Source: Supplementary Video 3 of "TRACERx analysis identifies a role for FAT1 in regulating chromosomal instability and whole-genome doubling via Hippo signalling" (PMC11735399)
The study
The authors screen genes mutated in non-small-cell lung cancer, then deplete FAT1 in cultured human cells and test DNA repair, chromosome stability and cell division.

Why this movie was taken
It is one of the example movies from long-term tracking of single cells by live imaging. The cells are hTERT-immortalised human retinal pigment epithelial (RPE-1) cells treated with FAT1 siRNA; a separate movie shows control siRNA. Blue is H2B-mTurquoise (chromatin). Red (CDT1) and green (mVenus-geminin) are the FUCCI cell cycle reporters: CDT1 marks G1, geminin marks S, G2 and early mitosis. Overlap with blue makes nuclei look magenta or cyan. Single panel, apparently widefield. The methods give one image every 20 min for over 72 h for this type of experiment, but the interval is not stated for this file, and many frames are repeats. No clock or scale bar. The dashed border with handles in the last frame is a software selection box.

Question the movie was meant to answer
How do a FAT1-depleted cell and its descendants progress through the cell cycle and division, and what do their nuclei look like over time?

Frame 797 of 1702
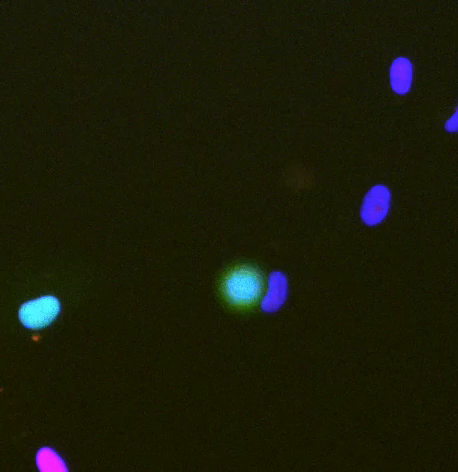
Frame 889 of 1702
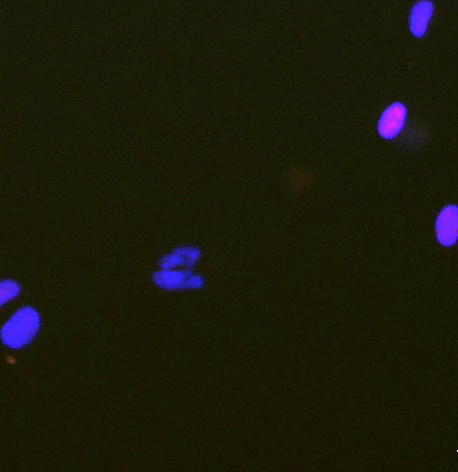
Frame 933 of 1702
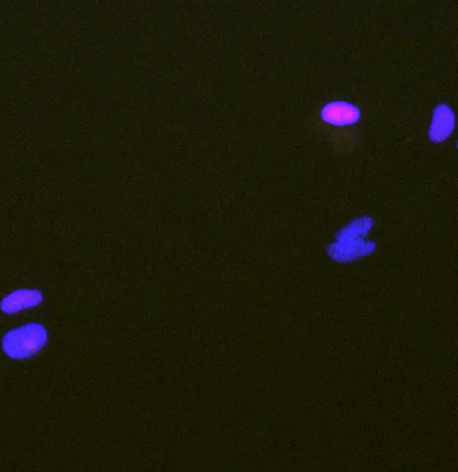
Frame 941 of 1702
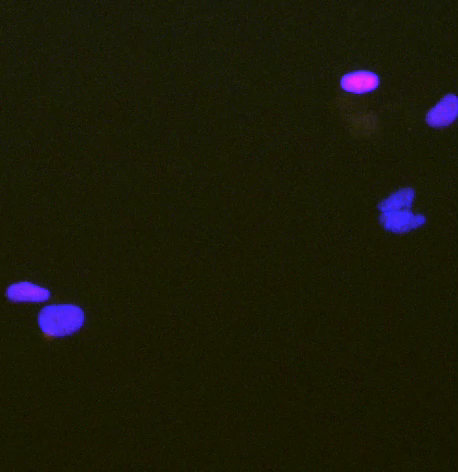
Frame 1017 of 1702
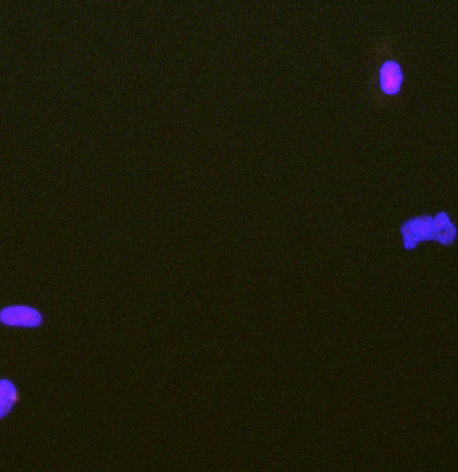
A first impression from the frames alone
Chromatin reappears as two facing bands, suggesting attempted anaphase and failed cytokinesis rather than simple slippage. Seen: at 878-889 the chromatin lies in two roughly parallel, lumpy bands with a gap that is closed at one end, and these later settle into two main bodies. Geminin vanished within about one image. Established: slippage without segregation often scatters chromatin into many micronuclei or one multilobed nucleus, while a chromatin bridge can make a cleavage furrow regress. Inference: the two-part layout and abrupt APC/C activation could mean that chromosomes were pulled into two sets while still connected, and the cell then failed to separate. The notes leaned toward slippage. The key images are out of focus, and slipped chromosome groups could also fold into two bodies.

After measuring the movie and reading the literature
Undivided cell keeps one shape-shifting folded nucleus
In the one FAT1-depleted cell that rounded up for about eight hours and did not divide, the chromatin first reappeared as one connected mass with holes and only later opened, closed and reopened into two linked lobes, so the "two facing bands" do not show whether its chromosomes had ever been pulled apart.

The decisive test cannot be run. The only image between the rounded and the flat cell (829) is out of focus, and there is no spindle or membrane marker. What follows concerns one cell, the only prolonged mitosis followed in this movie.

The cell inherited a two-lobed nucleus, rounded up near frame 625 and stayed round for about 25 images, roughly 8 h at 20 min each. It flattened as one cell, and no second daughter was found.

The first reader saw two facing chromatin bands at 878-889 and suggested an attempted anaphase and failed cytokinesis. The bands are real. The images skipped in that reading change their meaning. The first flat image, 838, is sharp and shows one elongated mass with holes. It then unfolds into loops. Parallel bands appear at 865, have closed at 943 and later reopen as two linked bodies. They are a passing shape of a folded nucleus and cannot be read as a frozen record of separation.

They do not disprove separation either. In two of two ordinary divisions, clean sets are visible while geminin is fading, but in one of these the daughters touch and look like a single mass one image later. The lobes here, near 40:60, would fit two unequal linked sets.

Geminin does not settle it. The final fall takes two images, as in ordinary divisions. In an unclipped ring it drifted down 14% before a faster fall, as arrested cells do before slippage. But the sister, which never rounded, lost geminin over the same later images, so a shared cause or an imaging change cannot be excluded.

In RPE-1, induced slippage rather than induced cytokinesis failure makes nuclei misshapen and variable. With the long arrest, this makes exit without effective segregation my first choice, at about 50%, with aborted anaphase and failed cytokinesis at about 38%. Nuclear shape is weak evidence, since FAT1 loss deforms nuclei even after normal divisions.

The paper plots failed cytokinesis as 20% of second mitoses after deformation, where this cell would probably fall. No slippage category appears in Fig. 6, Fig. 8f, Extended Data Figs 7, 8 and 10 or Supplementary Fig. 8. Its failed-cytokinesis example also shows one lobed nucleus and no resolved furrow. What remains new is one unexplained example of known behaviour. Whether FAT1 loss causes it is untested. Imaging every 2-3 min with spindle and membrane markers would decide.

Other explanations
1. Attempted or partial anaphase with linked chromatin, then no furrow or furrow regression (the first reader's view; the paper's usual category). About 38%.
For: 838 is elongated with a hole near each end; two clusters joined by a narrow link at 856-865; similar lobe proportions later; a normal pair can also look like one mass one image after anaphase (118); FAT1 loss raises bridges and failed cytokinesis.
Against: no two separated sets are ever seen; the bands appear late and reverse; geminin loss does not discriminate.

2. Multipolar or disorganised spindle with no cleavage. About 8%.
For: several lobes and holes at 838-856.
Against: no separate micronucleus or third body persists.

3. Wrong cell, fusion, or a daughter lost from view. About 4%.
For: a bean-shaped neighbour overlaps the cell at 805-820.
Against: that nucleus is separate again at 838 and 856, and nuclei at 838 are accounted for.

4. Bands as focus or display artefact. Rejected: present in several independent images and more than one threshold.

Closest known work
NEAREST: PMC13672370 (opened). In RPE-1, induced slippage gives highly variable nuclear deformations driven by microtubules on softened nuclei; induced cytokinesis failure leaves circularity and solidity near 1. Same: cell line, undivided cell, deformed chromatin after exit. Differs: slippage was forced (Eg5 + MPS1 inhibition, or cyclin B1 degradation). What is left as new: one spontaneous, long, undivided mitosis under FAT1 siRNA, with the route unproven.

PMC7098889 (opened): FUCCI APC/C reporter falls progressively during mitotic arrest before slippage. Same: slow decline then exit. Differs: imposed arrest, no FAT1; and here the sister also declines.

PMC11735399 (source, opened): failed cytokinesis and poor second mitoses after FAT1 loss. Same cells and class; this cell is not described in the passages read.

PMC3343085 (search listing only): telomere dysfunction causes cytokinesis failure and polyploidy; nearest listing for the rival.

PMC9174277 (search listing only): multilobulated nuclei with disturbed mitotic duration after CCAR2 loss; similar look, different gene.

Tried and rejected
- One connected mass at 838 as proof of no segregation: weakened. At 118, one image after a clear anaphase at 109, normal daughters are also one component at thresholds 60-215.
- Slow geminin fall as proof of slippage: weakened. The sister falls over the same images.
- Check for a green-channel change: inconclusive. Dim green in non-geminin nuclei is steady near 10-12, but this may be blue bleed-through. The static background spot gave no usable signal at the position tried.
- Abrupt geminin loss as evidence for anaphase: rejected, 2 of 2 ordinary divisions fall the same way.
- DNA content from H2B: rejected because of clipping and later H2B rise.
- Third rounded cell (592-634): overlapped a neighbour and met the image edge; qualitative only.
- SV2 as calibration for cytokinesis failure: no resolved furrow or two-set anaphase; its trace has tracking errors at frames 8, 9 and 47.
- A check's automatic track took the wrong nucleus from 958; repaired in a check.
- The sister's geminin loss without rounding resembles the paper's bypass class; not pursued.

